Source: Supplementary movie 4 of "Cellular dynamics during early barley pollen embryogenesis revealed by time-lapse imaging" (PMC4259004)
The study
The authors isolate immature barley pollen (cv. Igri) after an inductive treatment of the anthers (0.4 M mannitol at 25°C for 1 day, then 4°C for 1 day), culture it, and follow single grains by live imaging for up to 15 days to classify how they respond to culture.

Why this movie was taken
It is the example of one of the response types the authors define. The pollen is from a transgenic line expressing GFP with an SV40 nuclear localization signal under the maize UBIQUITIN1 promoter. Left panel: GFP fluorescence (green), marking nuclei. Right panel: the same field at the same time in differential interference contrast (DIC), showing cell outline, vacuole and cytoplasm. The grain to follow is in the centre; it begins as a uni-nucleate microspore with a large vacuole. Microspores are about 30 µm across. Confocal stacks of 9 planes were taken every 3 min, starting on transfer to KBP medium; the interval between movie frames is not stated, and no clock or scale bar is visible in the frames supplied.

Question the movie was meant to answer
What happens to the nucleus, the cytoplasm and the size of this grain during culture, and does it divide?

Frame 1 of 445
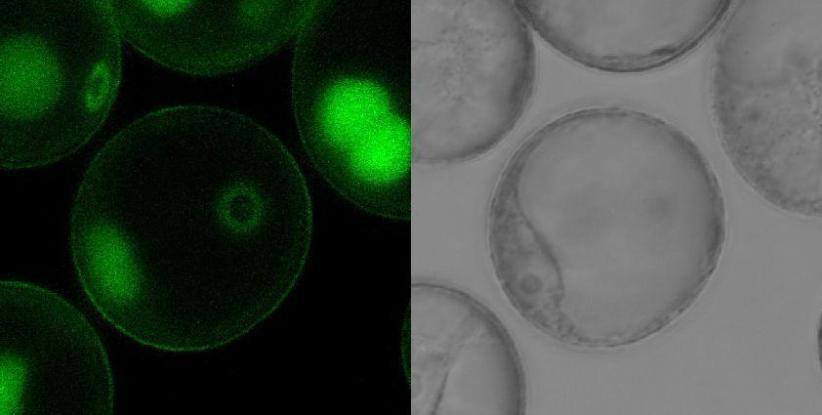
The central grain is a vacuolate, uni-nucleate barley microspore, a haploid product of meiosis. One large vacuole fills most of its volume and presses the cytoplasm into a thin layer under the wall, thickened into a pocket on one side. NLS-GFP, imported through nuclear pores, marks a single nucleus in that pocket, and DIC shows a small round body there, probably its nucleolus. The ring of signal across the grain is most likely autofluorescence from the thickened wall around the germination pore, not a second nucleus; a neighbour shows a similar ring at its edge. The nucleus therefore lies well away from the pore, as is typical of late uni-nucleate grass microspores.

In the anther, such a cell normally divides asymmetrically into a vegetative and a generative cell, then loses its vacuole and stores starch. Mannitol starvation and cold can divert it toward embryogenesis, in which it divides repeatedly inside the exine. The movie tests whether this grain divides, refills with cytoplasm, enlarges or dies.

At the start of culture its smooth outline, intact vacuole and confined nuclear GFP indicate intact membranes. Neighbours differ: one contains two touching, much brighter GFP bodies, probably two nuclei, so the population is not synchronous.

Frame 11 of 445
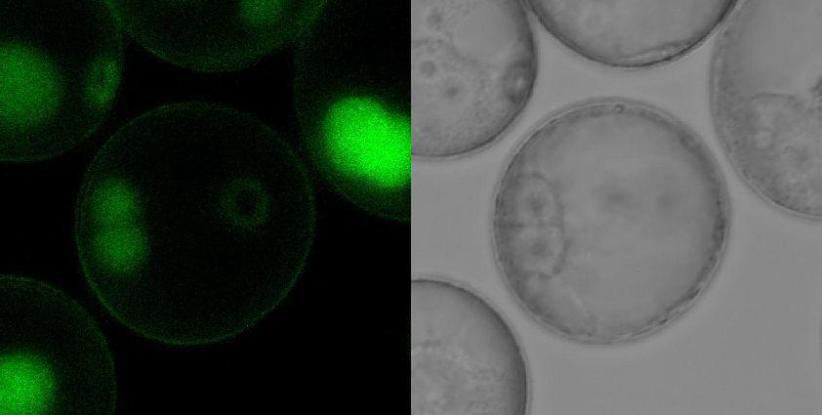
The central microspore now shows two nuclei side by side instead of one apparent nucleus. Over a few frames the elongated NLS-GFP body opens into two adjoining bodies of similar size and brightness. In DIC each has a smooth outline and its own nucleolus-like spot, and a thin line crosses the cytoplasm between them to meet the outer wall, possibly a cell plate left by an earlier division.

The nuclei lie side by side along the wall, which suggests a near-symmetric division. In normal pollen the generative cell is smaller, set against the wall, and has a more compact nucleus. Nuclear size alone cannot settle daughter fate, though.

Plant nuclei do not pinch in two, and NLS-GFP normally spreads through the cytoplasm when the envelope breaks down. It stays confined in every frame here, so no mitosis is likely to have taken place in this interval. Two nuclei, or one deeply lobed nucleus, were most likely present from the start, perhaps after a division during the inductive treatment, and come into view as the pocket shifts along the wall while the pore barely moves.

The large vacuole persists and the grain has not enlarged, so cytoplasmic refilling has not begun.

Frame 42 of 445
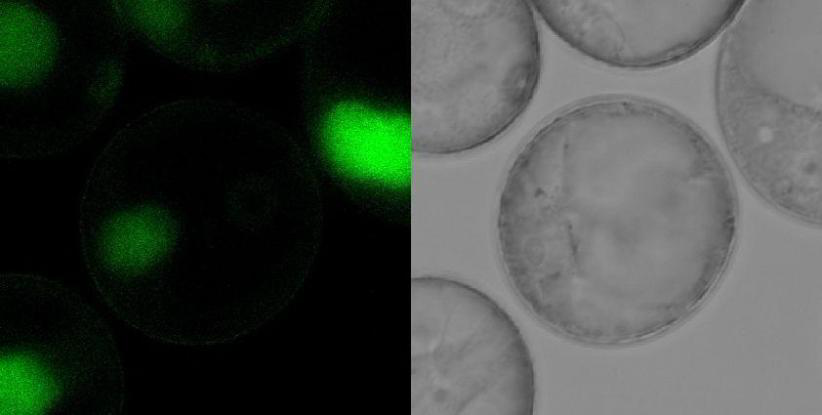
The central grain's two nuclei swing out of line with the wall, close up and overlap until NLS-GFP shows one compact body, larger than either nucleus alone. The pair turns by about 70°, one nucleus moving toward the vacuole, while the germination pore and the relief of the outer wall stay where they were. The nuclei are therefore moving inside a stationary grain, which makes cytoskeletal repositioning likely. Whether they fused or one lies behind the other is unresolved. Fusion would double the genome and is known in barley pollen embryogenesis, but it needs an absent or incomplete wall. DIC no longer clearly shows the line between them, though focus has shifted.

The lower neighbour shows what mitosis looks like here: its nuclear GFP spreads through the cytoplasm as the envelope breaks down, stays spread for several frames, then is reimported into separate bodies. The central grain never does this, so its nuclei are being rearranged rather than dividing.

The vacuole persists without clear enlargement of the grain.

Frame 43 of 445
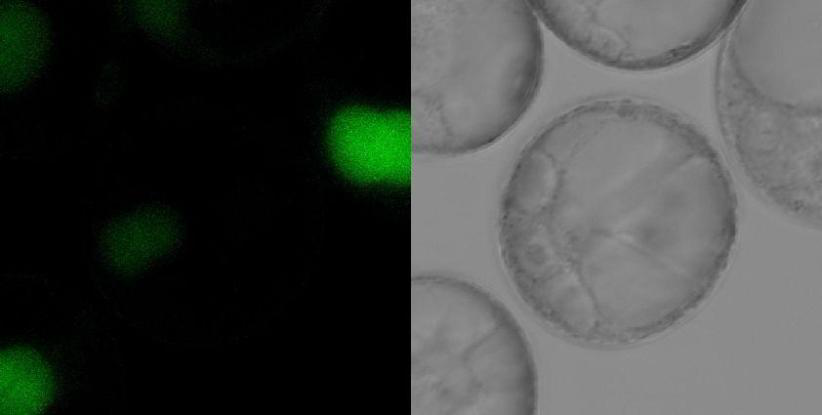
The central grain probably changes little over this one-frame step, but a sharper, different focal plane reveals how its cytoplasm is organised. Thin cytoplasmic strands cross the large vacuole and meet near its middle, and clear, membrane-bounded lobes, probably small vacuoles, flank the nuclear pocket along the wall. In plant cells such strands are usually actin-supported and can help move and anchor nuclei, so they could underlie the earlier turning of the pair. In cereal microspores, a star-like arrangement is often an early sign of embryogenic reprogramming, but the strands may simply have been out of focus before, and the lower neighbour has them too.

NLS-GFP dims in every grain at once, so this is an imaging change, not protein loss. The central signal remains nuclear and is now oblong with a shallow notch, favouring two overlapping nuclei over fusion, though weakly. The line I called a cell plate could equally have been a strand or vacuolar membrane.

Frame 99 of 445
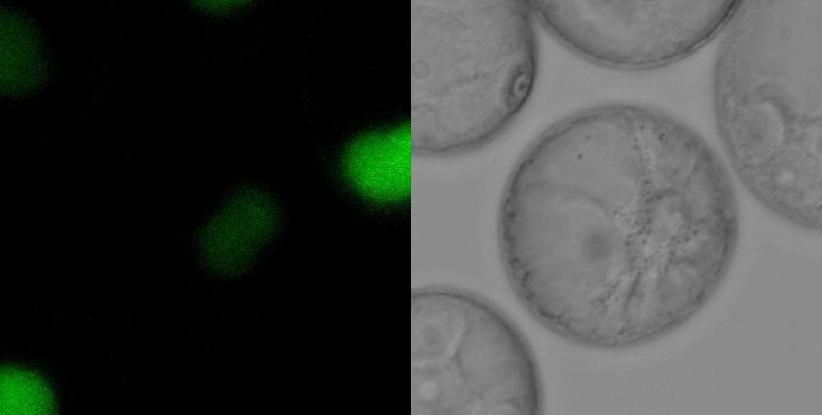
The central grain carries its nuclei and cytoplasmic pocket from one flank around to the other, and in toward the cell centre. The NLS-GFP bodies sweep well over a quarter of the way round the cell, ending much nearer the centre than they began. The outer wall does not turn with them: its relief stays in register throughout, and the germination pore holds its place while it can be seen. The movement therefore happens inside a stationary grain, probably driven by the cytoskeleton through the strands that surround the nuclei. In cereal microspores stressed with mannitol, movement of the nucleus to the centre, with strands radiating from it, is linked to reorganised microtubules and to the start of embryogenesis [PMC8656030], though this movie does not show the filaments.

The turning also exposes two lobes with a clear waist between them, so two nuclei, or one strongly constricted nucleus, persist and the compact body seen earlier was overlap rather than completed fusion. By the end of the interval the waist is shallower. GFP never spreads into the cytoplasm, so no mitosis has occurred.

The pocket becomes deeper and more granular, with strands crossing the vacuole, which suggests early cytoplasmic growth. The large vacuole persists, and the grain has not measurably enlarged.

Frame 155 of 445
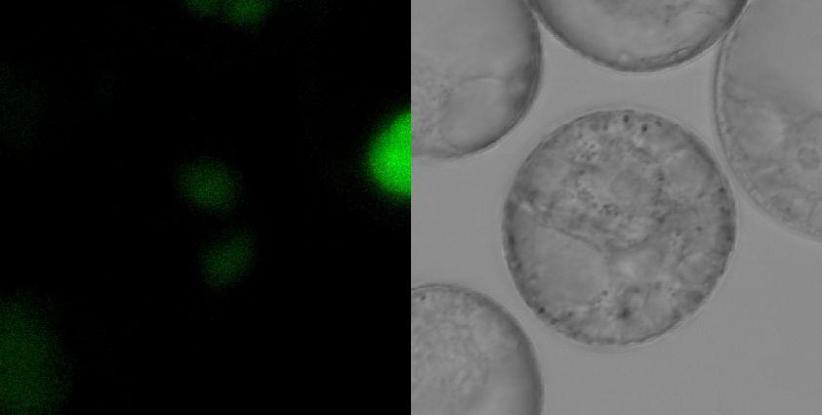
The central grain's two nuclear lobes become one round nucleus, which then goes through mitosis. The waist disappears as the body reaches the middle of the cell, held by strands radiating to the wall. The rounded body is about 20% wider than each lobe, roughly twice a lobe's volume, so it is not simply one lobe hidden behind the other. That fits fusion of two nuclei, though one dumbbell-shaped nucleus rounding up would look the same.

NLS-GFP then drops to a faint haze within one or two frames while the right-hand neighbour stays bright, so the envelope has probably broken down and released the reporter. About six frames later two well-separated, flattened bodies appear within the haze, as re-formed envelopes reimport GFP. They then round up and move somewhat closer together.

The two new nuclei are similar in size and brightness, suggesting a symmetric division rather than normal pollen mitosis. One mitosis of one nucleus explains why only two nuclei result; two unfused nuclei would have to share a spindle. If fusion came first, each daughter would carry a doubled genome.

A curved, granule-lined boundary now lies between them and could be a new wall, but a vacuolar membrane could look the same. Granular cytoplasm occupies more of the grain, and the vacuole appears subdivided. The grain is no wider, so this is internal reorganisation rather than expansion.

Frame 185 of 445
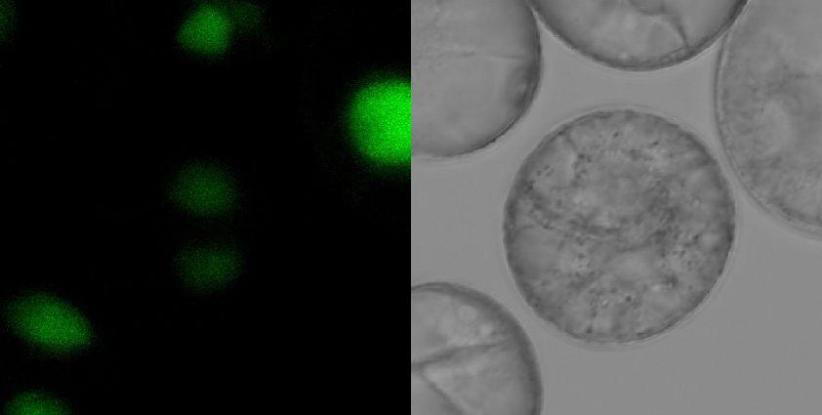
The central grain stays binucleate through this interval, as expected of interphase after mitosis. Its two NLS-GFP nuclei remain separate, similarly dim and a little broader, which probably reflects chromatin decondensing and continued import. The reporter never disperses, so there is no second division. The lower nucleus shifts until it lies almost directly beneath the upper one, flattened across the axis joining them.

The curved boundary between the nuclei persists, making a division wall more plausible. It is still irregular and lined with granules, however, so a cytoplasmic sheet between vacuoles remains possible. The lower-left neighbour offers a comparison: its diffuse GFP resolves into discrete nuclei, and sharp, branching partitions then appear, so that grain is probably already multicellular.

Granules gather around the upper nucleus and later look more dispersed. Granular cytoplasm and strands encroach on the remaining large vacuole beside the lower nucleus, suggesting further vacuole subdivision and cytoplasmic filling, though focus varies. The grain's diameter is unchanged, so it is still remodelling within a fixed volume.

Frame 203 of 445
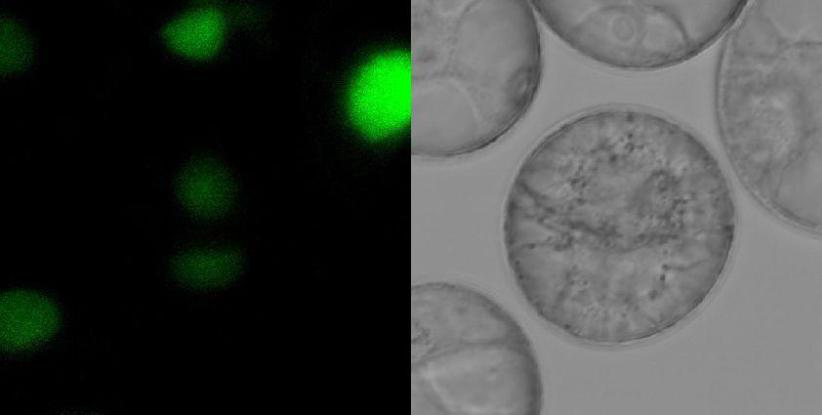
The central grain remains in a binucleate interphase. Both NLS-GFP nuclei stay discrete and equally dim, with no dispersal of the reporter, so no second mitosis has begun. The upper nucleus becomes rounder, while the lower stays flattened parallel to the boundary between them, perhaps pressed between that boundary and vacuoles.

The boundary repeatedly reappears as a curved line running from the outer wall beneath the upper nucleus. Its persistence favours a division wall, but it remains granular and irregular, unlike the smooth partitions in the lower-left grain, so a cytoplasmic sheet is still possible.

Dark granules, possibly plastids or lipid bodies, shift from frame to frame but repeatedly ring the upper nucleus, which suggests active cytoplasmic transport around it. The lower half also looks finely granular, with no single large vacuole in view, consistent with continued vacuole subdivision. The grain's diameter is unchanged.

In the lower-left grain, one nucleus changes from spindle-shaped to rounded. Its GFP dims by about 40% but stays nuclear, so it is being reshaped or turned rather than dividing.

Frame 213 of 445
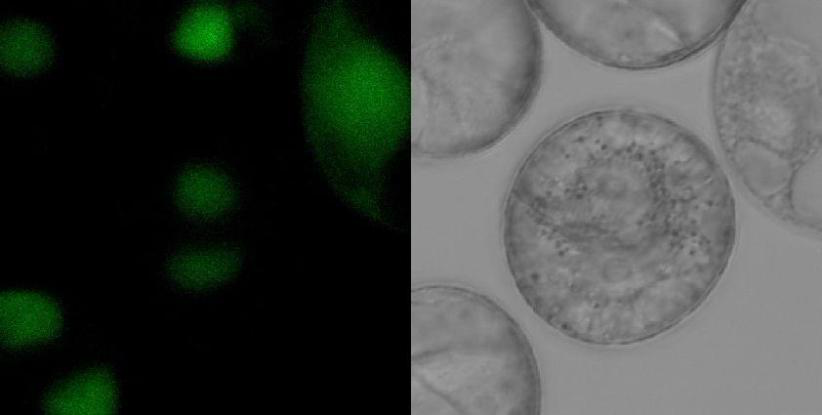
The central grain stays in binucleate interphase while its right-hand neighbour probably enters mitosis. In the neighbour, NLS-GFP is confined to a bright nucleus until late in the interval. The nucleus then dims as the reporter spreads along the thin peripheral cytoplasm and fills the cell, as expected when the nuclear envelope breaks down. The signal stays inside the cell and out of a vacuole, so the plasma membrane and tonoplast seem intact, which argues against lysis. Only reimport into daughter nuclei would confirm division.

In the central grain, both nuclei keep their GFP and each shows a round, nucleolus-like body, supporting interphase. The boundary between them sharpens at times into a continuous arc cupping the upper nucleus and reaching toward the outer wall on both sides. This strengthens the case for a division wall, though a cytoplasmic sheet remains possible. Granules still ring the upper nucleus, and the grain has not enlarged.

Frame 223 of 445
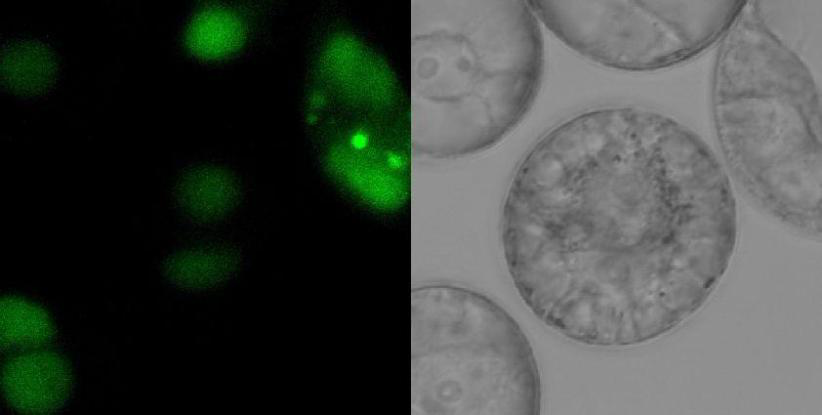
The right-hand neighbour completes an unusual mitosis and divides its cytoplasm, while the central grain stays in binucleate interphase. In the neighbour, NLS-GFP remains dispersed at first, then quickly concentrates into one broad mass. A darker band splits the mass into two large bodies, and DIC shows a smooth line in that band, running between the bodies from the outer wall across the cytoplasm. This order fits reimport as envelopes re-form around separated chromosomes while a cell plate is laid down between them. Several small GFP bodies, two very bright, finally lie between and beside the large ones. They could be micronuclei around lagging chromosomes, but reporter aggregates would look similar. The cytoplasm's inner edge bows against a large clear space, probably the vacuole, while the outer wall stays rounded.

The central grain keeps two discrete, equally dim nuclei and nearly the same diameter. Granules still ring the upper nucleus, while many small clear compartments separated by radial strands line the periphery, supporting a subdivided vacuole. Its granular boundary blurs with focus and never becomes as sharp as the neighbour's new partition, so it adds no new evidence for a wall.

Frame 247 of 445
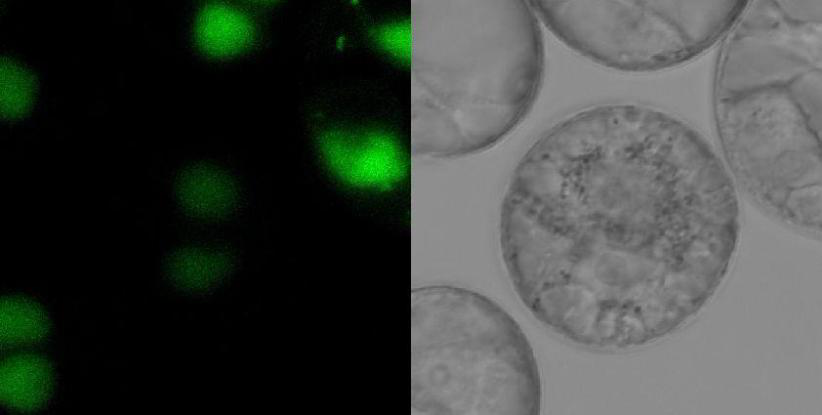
The right-hand neighbour re-establishes nuclei on either side of its new partition, while the central grain stays in binucleate interphase. In the neighbour, the two large NLS-GFP bodies draw apart and the lower becomes shorter and brighter as the haze between them clears, consistent with continued import into re-formed nuclei. Its uneven brightness could mean lobing or an overlapping nucleus. The small GFP bodies shift and drop in number; a bright one lies against the upper nucleus before leaving view. Micronuclei remain possible, but absorption cannot be told from movement out of focus.

The partition between the nuclei persists and stays sharp, as a finished cross wall would, while finer lines between clear compartments could be cytoplasmic sheets.

The central grain keeps two discrete, dim nuclei, the lower at times showing a round nucleolus-like body. Dark granules still ring the upper nucleus and rearrange between moments, consistent with ongoing cytoplasmic transport. The grain may be just beginning to widen, by 1–2%. It shows no definitive division wall.

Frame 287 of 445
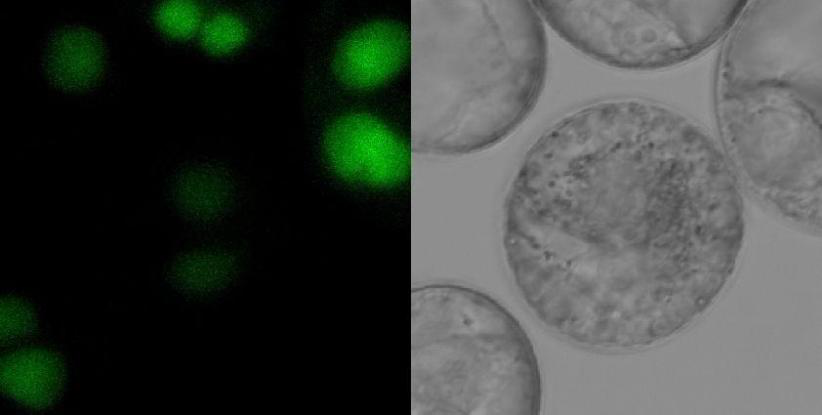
The central grain remains arrested or slow in binucleate interphase, with no second mitosis, while its neighbours keep developing. Its two nuclei stay discrete and hold position. Their NLS-GFP fades by about a fifth while the neighbours' nuclei stay bright, so it may be making less reporter, or denser cytoplasm or a focus shift may be dimming it. Dark granules still ring the upper nucleus, and finely granular cytoplasm at times replaces the clear peripheral compartments. Those compartments reappear as focus changes, so filling is likely but unproven. The grain widens slightly, by 1–2%.

In the right-hand neighbour, the two large nuclei lie on either side of the persistent sharp partition, supporting completed cytokinesis. The small GFP bodies are gone, and the lower nucleus rounds up, then shows a notch, which could reflect lobing, overlap or merged micronuclei.

The grain above goes through mitosis. Its single large nucleus blurs and its GFP fills the surrounding cytoplasm for several frames as the envelope breaks down; two smaller nuclei of similar brightness then take it up again.

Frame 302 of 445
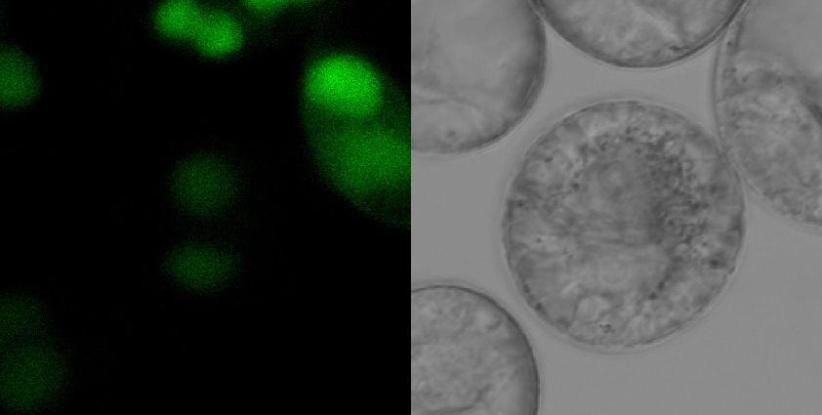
The right-hand neighbour begins another mitosis in only one of its two nuclei, while the central grain stays in binucleate interphase. The neighbour's nuclei first draw together until they touch or overlap, then part slightly. Late in the interval the lower nucleus abruptly loses its sharp edge and NLS-GFP fills the cytoplasm around it, so its envelope has probably broken down. The upper nucleus stays intact and bright. In a shared cytoplasm nuclei often divide together, so this asynchrony favours two separate cells, although the haze reaches beside the upper nucleus.

The lower-left grain's two visible nuclei lose their edges together within a single frame and leave only haze. Nuclei in the central grain and the grain above stay sharp, so this is probably envelope breakdown at the start of a synchronous mitosis rather than a focus change. A third GFP body appears at the field edge in the grain above, either a further nucleus or one turned into view.

In the central grain, each nucleus shows a clear nucleolus and the granules shift mainly to one flank of the upper nucleus. The curved boundary beneath it sharpens again, but it is still no definite wall. Its GFP begins to recover, and the grain continues to widen very slightly.

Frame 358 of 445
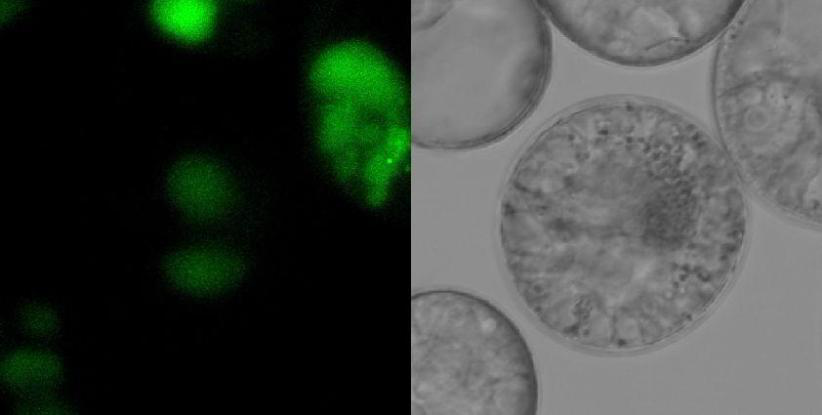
The central grain's two nuclei grow and fill with reporter, still in binucleate interphase, while its right-hand neighbour completes another abnormal mitosis. Both central nuclei stay discrete, but their projected area increases by about 15% and their NLS-GFP brightens by about half. The neighbour's nuclei do not brighten, so this points to continued reporter synthesis and import in a living, active cell rather than an imaging change. The dark granules, possibly plastids or lipid bodies, pack into a dense cluster on one flank of the upper nucleus, suggesting directed transport and polarised cytoplasm. Radial strands still separate small clear peripheral compartments. The grain is now some 5% wider than before the recent widening began, which suggests modest growth.

In the neighbour, the dispersed reporter quickly reconcentrates into irregular masses and small bright bodies, while the upper nucleus stays bright. This fits envelopes re-forming around badly segregated chromosomes, giving lobed nuclei and micronuclei, though nuclear breakdown or aggregates remain possible. The upper nucleus later broadens and loses its sharp edge, from overlap or focus.

The lower-left grain's haze resolves into discrete nuclei, completing its mitosis. The grain above's two nuclei merge into one bright body, by overlap or fusion.

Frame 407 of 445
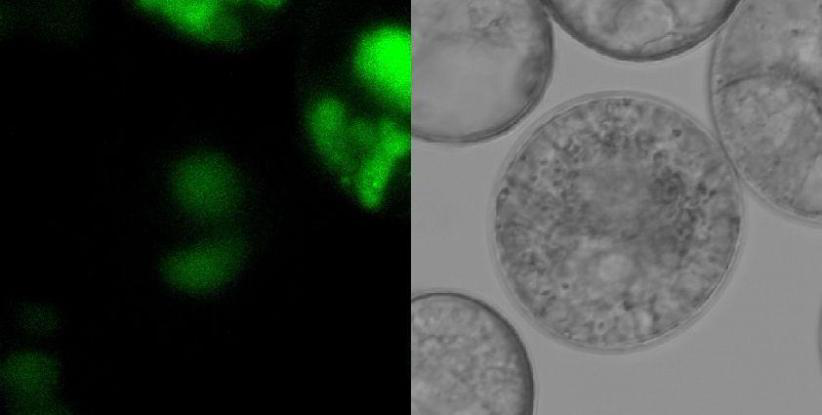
The central grain remains in binucleate interphase and keeps growing modestly and reorganising its cytoplasm. Both nuclei gain a little more NLS-GFP, then level off; the lower one tilts, and their facing edges come close without fusing. A clear round body in the lower nucleus's position is probably its nucleolus. The dense granule cluster loosens and granules spread around the upper nucleus, but the same flank stays the darkest, so the polarity weakens without disappearing. Fine granular cytoplasm replaces most of the clear peripheral compartments, which favours vacuole loss and filling, although focus contributes. The grain is slightly wider again.

The right-hand neighbour's lower cell now holds two large, irregular nuclei, with a dark gap separating them from the upper nucleus. Small bright bodies come and go beside them, as micronuclei or aggregates would. The upper nucleus regains a sharp edge and brightens, so it has stayed intact while the lower cell divided.

In the grain above, the compact GFP body quickly disperses, then reconcentrates into several uneven bodies, which suggests another mitosis, perhaps with poor chromosome segregation.

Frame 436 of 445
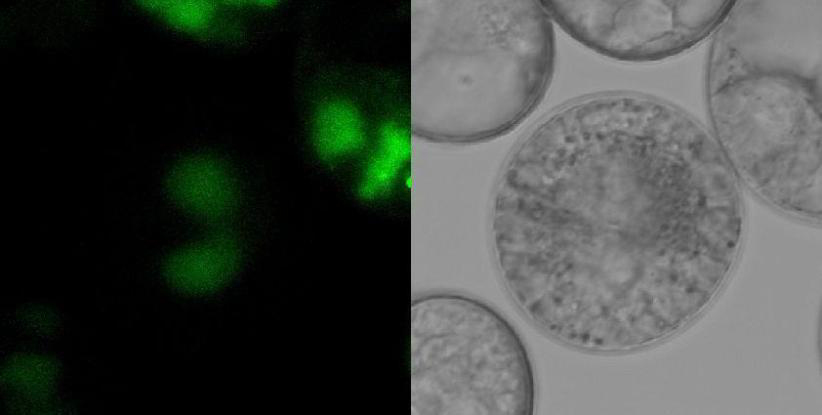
The central grain is still in binucleate interphase as the recording nears its end. Both nuclei retain steady NLS-GFP, so no second mitosis is visible, and their facing edges now touch on one side in projection. The grain is at most 1% wider than before. Dark granules crowd the same flank of the upper nucleus more densely again, so its polarity persists. Granular cytoplasm still fills most of the grain, and oblique streaks run from the wall toward the region between the nuclei. These are probably cytoplasmic strands, though focus contributes and a developing wall cannot be excluded.

The right-hand neighbour's upper nucleus loses its edge over two or three frames at the field margin. Faint GFP then outlines the cytoplasm around a dark vacuole for many frames before fading. This suggests envelope breakdown releasing the reporter, although the nucleus was also moving out of view; only reimport would confirm mitosis. A small, very bright body appears briefly in this cell near the end. The lower cell's nuclei stay bright below the sharp partition, supporting separate cytoplasms. One of them rounds up, and small, very bright bodies reappear beside the other, as micronuclei or aggregates might.

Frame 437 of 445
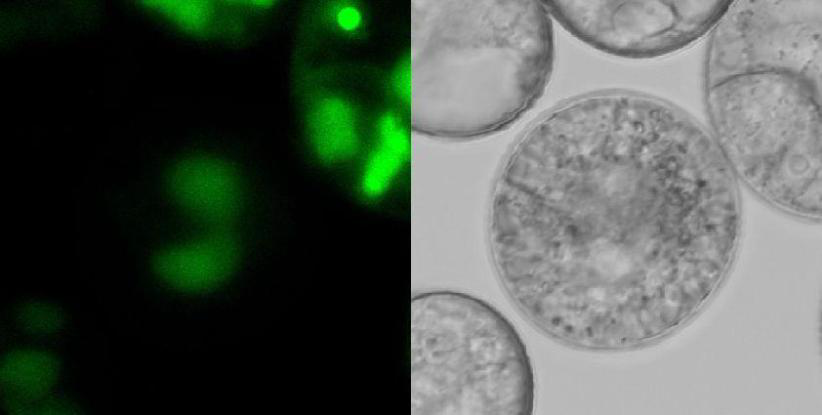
The central grain probably does not change biologically in this single step. NLS-GFP in every grain becomes brighter and less noisy, and the DIC background brightens too, so the acquisition settings have changed, together with the focal plane; some unrecorded time may also have passed. Both its nuclei keep NLS-GFP, and clear areas in the granular cytoplasm mark their positions, so binucleate interphase continues at the same diameter. The oblique streak running inward from its outer wall now looks like a thin, sharp line, but it fades before passing between the nuclei. It could be a cytoplasmic strand or an incomplete wall.

In the right-hand neighbour's upper cell, GFP bodies are visible again: one cut off at the field edge, just above the partition, and a small, intensely bright sphere, while faint GFP outlines the cytoplasm. After the earlier dispersal this fits reimport at the end of mitosis, but brighter imaging and refocusing could also have revealed them. The sphere resembles a micronucleus, compacted nucleus or aggregate. Below the smooth partition, a round, nucleolus-like body lies within the elongated nucleus, supporting an intact interphase nucleus.

